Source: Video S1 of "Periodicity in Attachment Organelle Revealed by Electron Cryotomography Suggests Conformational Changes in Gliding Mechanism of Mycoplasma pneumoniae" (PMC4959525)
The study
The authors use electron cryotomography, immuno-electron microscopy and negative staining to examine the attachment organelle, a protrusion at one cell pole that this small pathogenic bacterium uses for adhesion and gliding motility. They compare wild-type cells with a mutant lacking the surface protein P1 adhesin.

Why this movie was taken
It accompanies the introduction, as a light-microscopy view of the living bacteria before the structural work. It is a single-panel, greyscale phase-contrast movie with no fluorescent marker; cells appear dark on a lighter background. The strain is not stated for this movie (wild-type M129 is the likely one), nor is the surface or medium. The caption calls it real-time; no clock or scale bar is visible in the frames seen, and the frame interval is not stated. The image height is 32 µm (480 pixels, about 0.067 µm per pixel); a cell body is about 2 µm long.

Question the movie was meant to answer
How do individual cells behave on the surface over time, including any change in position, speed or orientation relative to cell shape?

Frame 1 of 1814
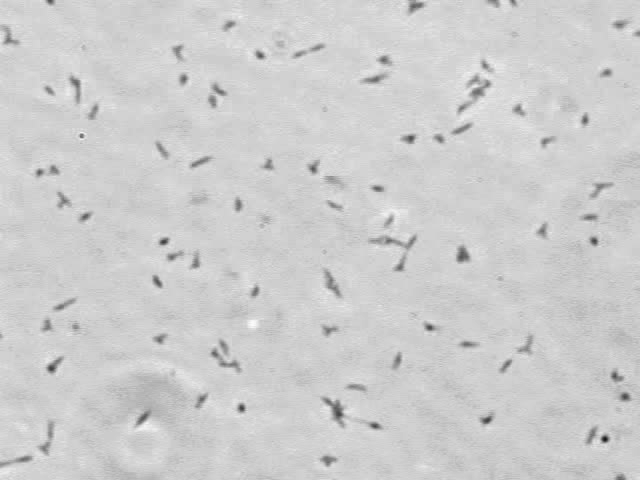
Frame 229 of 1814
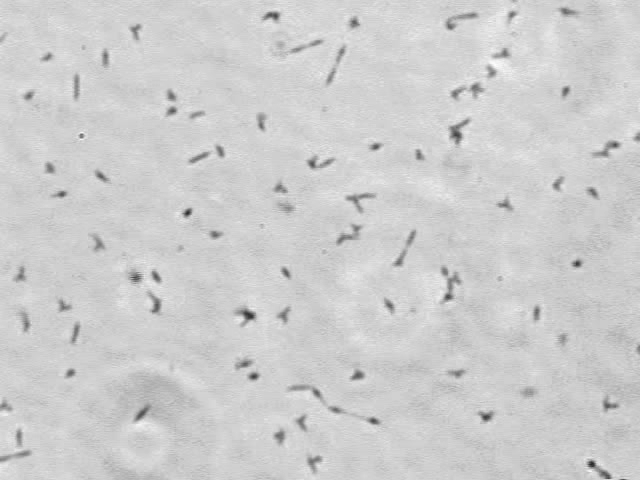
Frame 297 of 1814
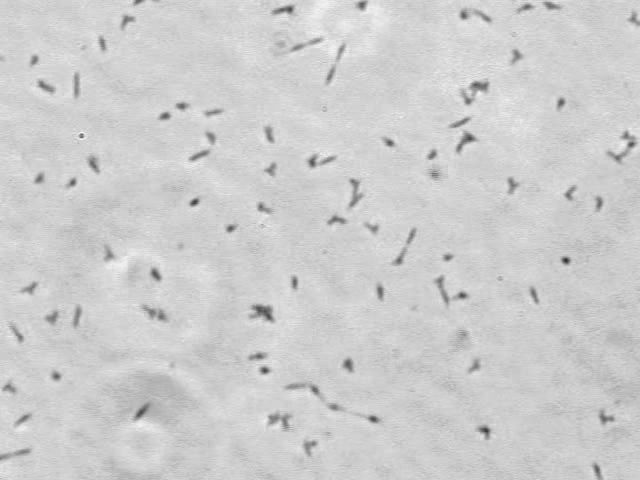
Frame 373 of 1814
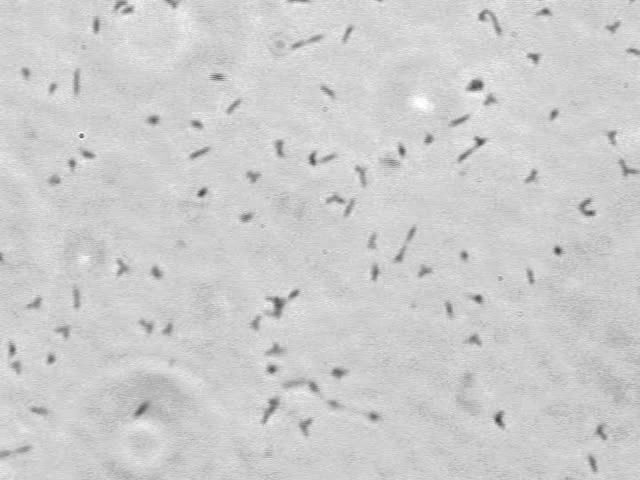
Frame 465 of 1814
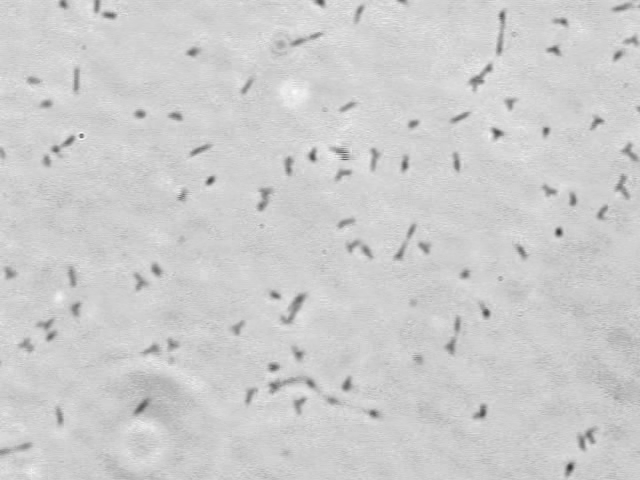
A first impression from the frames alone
Each cell keeps its own turning sense, clockwise or counterclockwise, through circles about 2 µm across. Seen: earlier tracking gave 28 of 209 long tracks turning through more than a full circle, 13 clockwise and 15 counterclockwise, and the sense matched between halves in 100 of 112 tracks that turned appreciably. The rod above the centre turned about 660° clockwise. Near-equal numbers of the two senses argue against a handedness fixed by the species' molecules or by the surface. Inference: each cell carries a lasting asymmetry, such as a bent or off-axis organelle or unevenly placed adhesins. It may be set at division and could be opposite or shared in sister cells; that is a guess.

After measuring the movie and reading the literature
Tightly circling mycoplasma cells keep their turning direction
In one movie, Mycoplasma pneumoniae cells that curve tightly as they glide nearly always keep turning the same way, clockwise or counterclockwise in about equal numbers, while gently curving cells keep their sense only loosely and a few cells switch.

Mycoplasma pneumoniae pulls itself along by a protrusion at one pole. In this movie some cells draw circles about 2 µm across, and neighbours can circle in opposite senses. Does each cell keep its own sense? For tight turners, nearly always; for the rest, only loosely.

The cause was not tested: the protrusion is not resolved, no division was followed, and no second movie exists. The one check of shape in the body's own frame found no prediction of later turning.

After a 1.6 µm stage drift was removed, 172 mobile tracks gave 15 clockwise and 14 counterclockwise cells-or-fragments passing a full circle, from about 22 to 28 cells depending on merging. Shuffled turning gives 0.44. The named rod turned about 650°.

Choosing tracks by their total turn flatters such counts, so I classed cells by their first 40 frames and looked later. Of tight turners, 46 of 47 kept their sense, and 10 of 11 at the longest delay; gentle turners did so in 23 of 33, and 1 of 4. Signed curvature correlates 0.80 between halves, 0.75 to 0.78 with one fragment per merged cell. The long-lag memory near 0.7 rests on 16 tracks, 12 of them circlers; without circlers it falls to 0.19 at lag 120 and -0.09 at lag 160, a set that itself selects against constant turning. Two isolated rods truly switched. 'Each cell' is therefore too wide.

Species handedness is unlikely, since mean curvature is zero within error. Local surface steering is unlikely, since different coexisting cells at one spot disagree. Contacts do not explain the persistence, though they accompany some switches. An asymmetry in the cell itself is the best remaining account. Bend along the path correlates with curvature (0.48) and adds nothing beyond past curvature; the front leaning into the turn may be a result of turning.

All five source figures were opened and none plots paths; some organelles in Fig 3 look bent sideways. The Methods read have no light-microscopy section. Among papers opened, PMC8191905 excluded curved M. pneumoniae paths and PMC4207318 reports circles in M. gallisepticum. What remains new is the counted persistence and balance of sense in tight turners. A closed M. genitalium paper on organelle curvature (title) may come closer. Following cells through division, with a labelled organelle, would decide the cause.

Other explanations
1. Bias that drifts slowly, at a rate differing between cells (0.3): for, decay in non-circlers and real switches; against, tight turners 10/11. In simulations of all track lengths, memory of about 50-200 frames gives r at lag 120 of 0.06-0.34 and 400-1600 gives 0.51-0.59; observed 0.74 matches best an unlimited memory (0.68, 95% 0.53-0.76), but the simulations ignore that circlers make up most long tracks. Early curvature does not itself predict track length (rho 0.07, p=0.36). 
2. Local surface steering (0.03): first test gave rho 0.28, contaminated by fragments of one cell; coexisting pairs 0.05. 
3. Neighbour contacts (0.05): contact fraction vs |curvature| rho 0.04; they accompany some switches. 
4. Species handedness (0.02): mean +0.03±0.05/µm, 0.04-0.07 within error by group. 
5. Drift, smoothing, selection (0.02): drift removed, windows separated, selection on early data only. 
6. Visible bend is enough (0.1): holding simple bend constant, k1 to k2 rank partial 0.77; bend beyond k1 0.08, p=0.38. Bend is coarsely measured. Image-based prediction reached CV r 0.83 and 0.80 in the same half, but 0.31 (rho 0.56) for the later half.

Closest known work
Nearest opened for the species: PMC8191905 (by keyword) selected 'straightly moving cells with less than 0.19 of curvature in a trajectory', so curvature differences were evidently known; no sense or persistence found. Nearest opened for the path pattern: PMC4207318 (by keyword), M. gallisepticum paths 'consisted mainly of circles and bends'; no per-cell sense found. LEFT AS NEW: the count of persistence and balance of sense in tight turners, and the weak persistence of gentle turners. Closest mechanism, not openable: Burgos et al. 2008, M. genitalium MG_217, title seen in references: gliding modified 'by altering terminal organelle curvature'; it may already report sense. PMC4923136: paired plates bend about 30°, left-right axis implied, orientation in gliding unknown. PMC4669176: bend in slim plates. PMC8498583, PMC11984735, PMC4833410, PMC2759538, PMC11940719, PMC8475190 opened by keyword: no turning sense found. From memory only: Radestock and Bredt 1977 described bends and circles in M. pneumoniae.

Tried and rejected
Whole-image registration locked on fixed dirt; first spot templates failed. My earlier claim of non-decaying memory in all cells was dropped after the fixed-set and non-circler lag curves. Surface agreement 0.28 vanished with coexisting cells. Image prediction 0.83 was rejected as a cause (partly kinematic, fragment leakage; an outlier near -4 also distorts r in a check, so its partials are not used). Division and sisters: not attempted.

